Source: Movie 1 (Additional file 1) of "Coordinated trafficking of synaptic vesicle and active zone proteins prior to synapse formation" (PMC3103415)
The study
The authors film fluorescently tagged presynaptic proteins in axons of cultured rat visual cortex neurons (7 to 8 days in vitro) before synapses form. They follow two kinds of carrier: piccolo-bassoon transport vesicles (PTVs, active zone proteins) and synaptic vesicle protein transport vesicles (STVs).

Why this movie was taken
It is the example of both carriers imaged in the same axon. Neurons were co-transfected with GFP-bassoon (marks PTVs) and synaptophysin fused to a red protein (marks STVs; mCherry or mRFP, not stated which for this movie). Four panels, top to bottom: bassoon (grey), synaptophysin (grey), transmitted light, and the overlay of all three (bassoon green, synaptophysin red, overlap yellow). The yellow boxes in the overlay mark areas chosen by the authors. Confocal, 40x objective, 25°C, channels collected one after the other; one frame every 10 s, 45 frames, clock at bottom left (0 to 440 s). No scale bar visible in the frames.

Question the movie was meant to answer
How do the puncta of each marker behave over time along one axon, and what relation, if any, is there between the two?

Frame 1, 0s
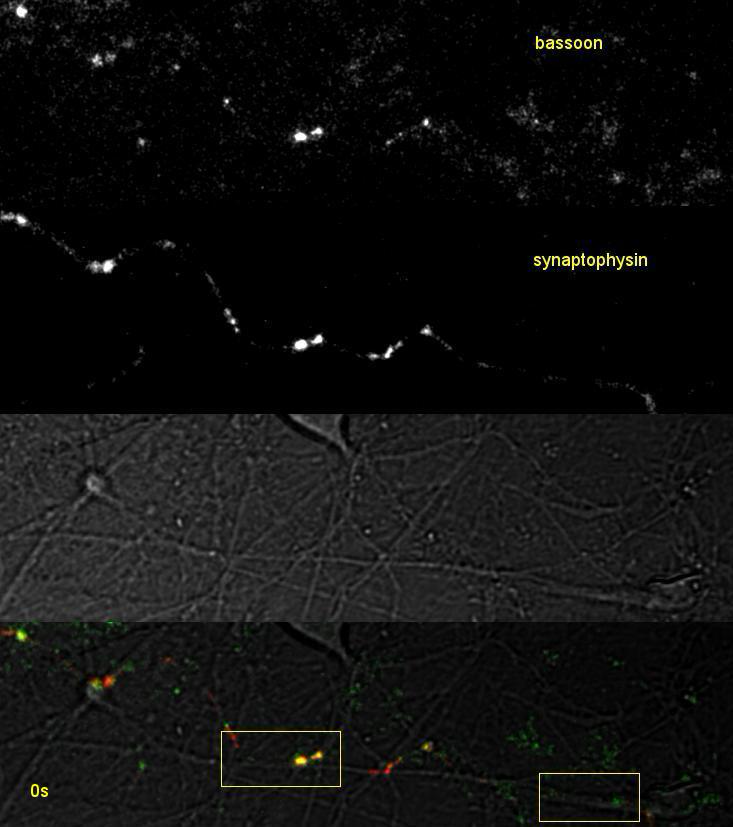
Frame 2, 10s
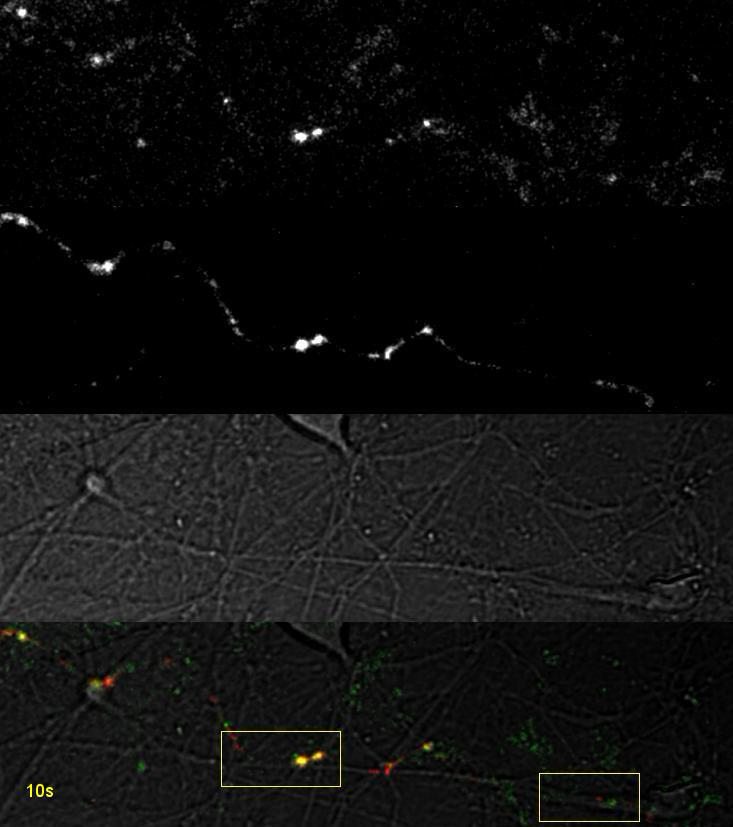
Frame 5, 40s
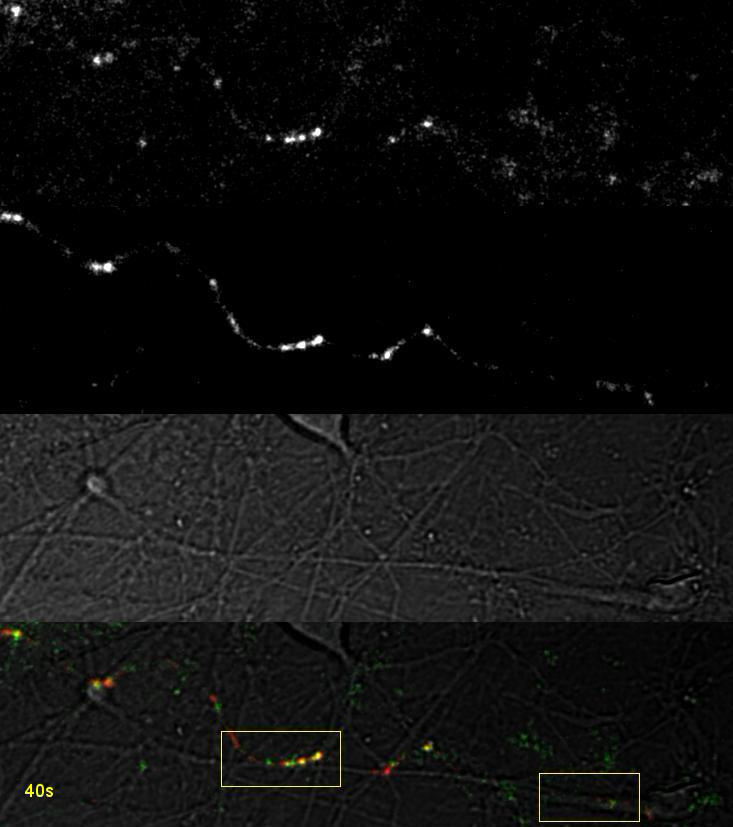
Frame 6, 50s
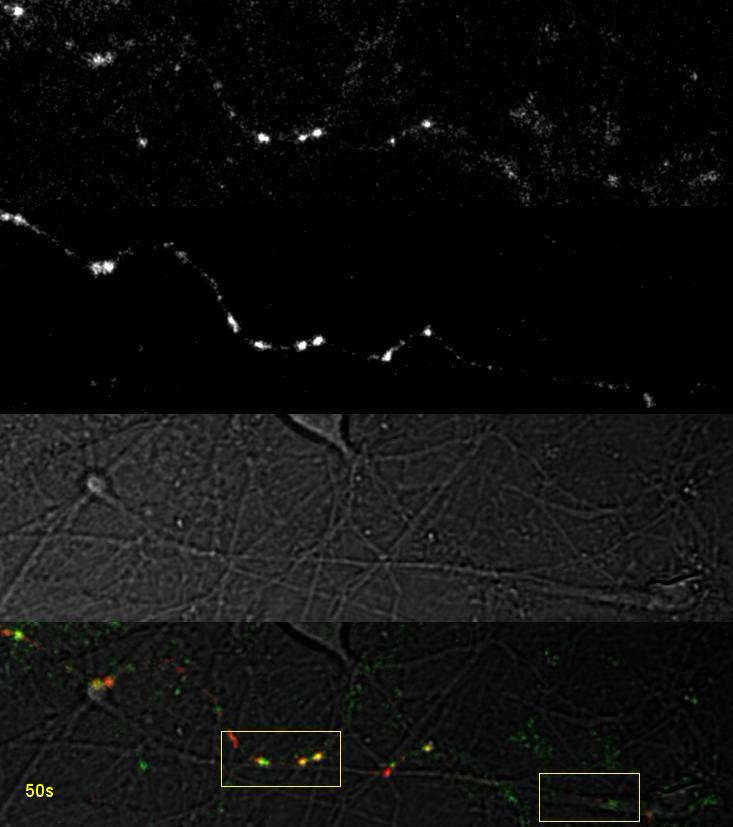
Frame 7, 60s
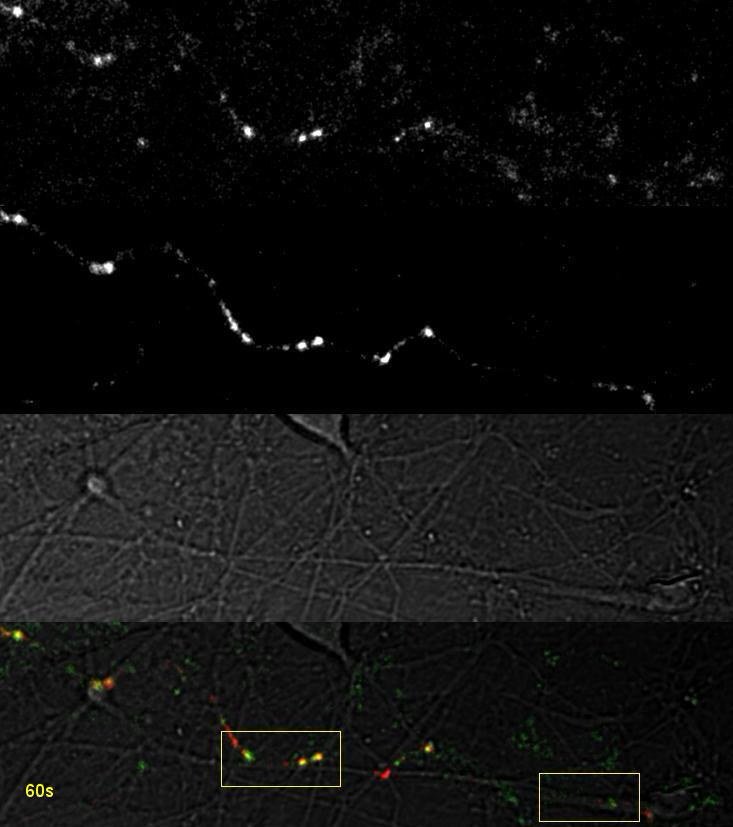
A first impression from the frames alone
An initially overlapping deposit comes apart in opposite directions, and the bassoon spot later returns to its first position without the STV cluster. Seen: at 0-40 s a small bassoon spot lies on or beside the synaptophysin-rich cluster. By 60-80 s bassoon has stepped toward the bend, and by 100-110 s the synaptophysin cluster has shifted the other way, toward the left box. They stay apart. Bassoon lies close to its starting position at about 250-260 s and again at 420-440 s, while the synaptophysin cluster does not return. The stationary punctum at the bend serves as a local reference, so field drift is unlikely. Inference: PTV and STV material can dissociate and take opposite directions, and the PTV may hop between two favoured positions that do not depend on its STV neighbour. The steps are small and the spot is dim. It may not be the same spot throughout.

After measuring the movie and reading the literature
Two synapse cargoes part; one revisits its site
In one stretch of one young nerve fibre, a spot of active-zone protein that began beside a bright cluster of vesicle protein stepped away, the cluster then moved off the other way and did not come back, and an active-zone spot that is probably the same one later revisited the starting place twice.

Before synapses form, axons carry active-zone proteins (marked by bassoon) and synaptic vesicle proteins (marked by synaptophysin) in separate carriers that sometimes travel and pause together. The first reader saw a bassoon spot part from a synaptophysin cluster and later return without it. This is one spot, one cluster, one axon, and there is no second movie. Whether the two were ever attached, whether the spot is the same across 10 s gaps, and what makes it stop cannot be tested here.

The movement is real. With drift removed, the bassoon spot sits at the foot of the slope for 0-30 s, moves about 8 pixels toward the bend by 60 s, returns at 250-260 s, goes out to about +14 at 280-330 s, rests near +8 until 410 s and is back at 420-440 s. Its scatter at rest is about 1 pixel, and stationary puncta stay within 1.2. The cluster leaves the other way between 80 and 110 s and is absent at both returns.

Details change the story. Bassoon leaves first, so this is not one synchronous split, and it has three positions, not two. One spot throughout is likely: start and plateau are never both occupied in 45 frames, nor all positions empty, and a faint bassoon signal nearby moves away from the site before the last return. Against this, the spot is dimmer at 250-260 s.

Is it free of synaptophysin? Free of the bright cluster, yes. Weaker synaptophysin steps with it in 2 of 6 hops, a single out-and-back trip at 240-270 s, and in none of 29 frame pairs without a hop. The other four hops show no joint step, and red at the spot is at bleed-through level at 300-350 s and 420-440 s. The overall red-green correlation is lost when a quarter of the green is subtracted. Carrying of synaptophysin is a hint only.

The source paper makes the behaviour ordinary. It says the carriers often moved separately before or after moving together, shows one bassoon carrier returning to a site, and counts bassoon carriers pausing at 74% of encounters with sites synaptophysin had left, close to its simulation. It favours independent recruitment to a common signal. All seven figures were viewed; none identifies this stretch. PMC3898717, on capture and dissociation, could not be opened.

Verdict: a real, measurable instance of published behaviour. What would be left as new is whether a deposit shares out its synaptophysin when it divides, and one excursion cannot decide that. Interest is low.

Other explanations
1. Drift, focus or localization error (<3%). For: about 2 px real drift, dim spot. Against: corrected references stay within 1.2 px; hops from start to plateau are about 7-10 px; the two channels move opposite ways.

2. A late spot is a new arrival (about 8% at 420 s, about 10% at 250 s). For: 10 s sampling; dimmer at 250-260 s; a faint bassoon signal lies to the left at 400-410 s. Against: that faint signal lies further left each time (about x 367, 363, 356 at 400, 410, 420 s), away from the site, and is only 51-58 grey levels against 164 for the returning spot. Sites exchange in the same frame.

3. Spot and cluster were neighbours, never joined (about 45%, compatible with the best explanation). For: centres 2.4-6.6 px apart at 0-30 s, bassoon leaves first, channels scanned in turn. Against: strong red at the bassoon position at 0-30 s (223-245). 'Dissociation' is therefore unproven.

4. The weak red that follows bassoon is bleed-through or passing STV (about 50%). For: 4 of 6 hops show no joint step; red at the spot falls to bleed level at 300-350 s and 420-440 s; the red-green correlation fails once 0.25 of green is subtracted. Against: sequential channels; 24 of 33 frames from 120 s on exceed the 99th-percentile bleed ratio, although on-axon synaptophysin background adds to this.

5. Chance stops rather than fixed sites: cannot tell.

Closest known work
PMC3103415 (source, opened) is the nearest: it reports carriers moving separately before or after moving together, one PTV returning to a site, and PTVs pausing at vacated STV sites. Left as new: only this ordered instance, and an untested hint that a little synaptophysin goes with the bassoon.

PMC4049477 (opened, keyword passages): neuroligin-dependent recruitment; says STVs and PTVs can be transported together. No such split-and-return in the passages read.

PMC10527734 (opened, keyword passages): review; AZ/SV co-trafficking may be one carrier with both cargos or packets of different carriers. No such event in the passages read.

PMC3898717 (Wu et al. 2013, C. elegans, capture and dissociation): tried, not available; a lead only.

PMC5986143, PMC6971973: seen in search, not opened.

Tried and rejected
- Field drift as the cause: rejected with stationary puncta.
- Repeated frames: none.
- Swap with the second bassoon spot up the slope: rejected, tracked separately to about 310 s.
- Arrival of the faint left-hand bassoon signal at 420 s: disfavoured, it moves away from the site.
- Only two favoured positions: rejected, a third is held for about 50 s.
- Both returns wholly without synaptophysin: not supported at 250-260 s; at 420-440 s red is within bleed range.
- Steady cotransport of synaptophysin: rejected, 2 of 6 hops only and correlation lost with 0.25 bleed subtraction.
- Conversion to µm: not attempted.

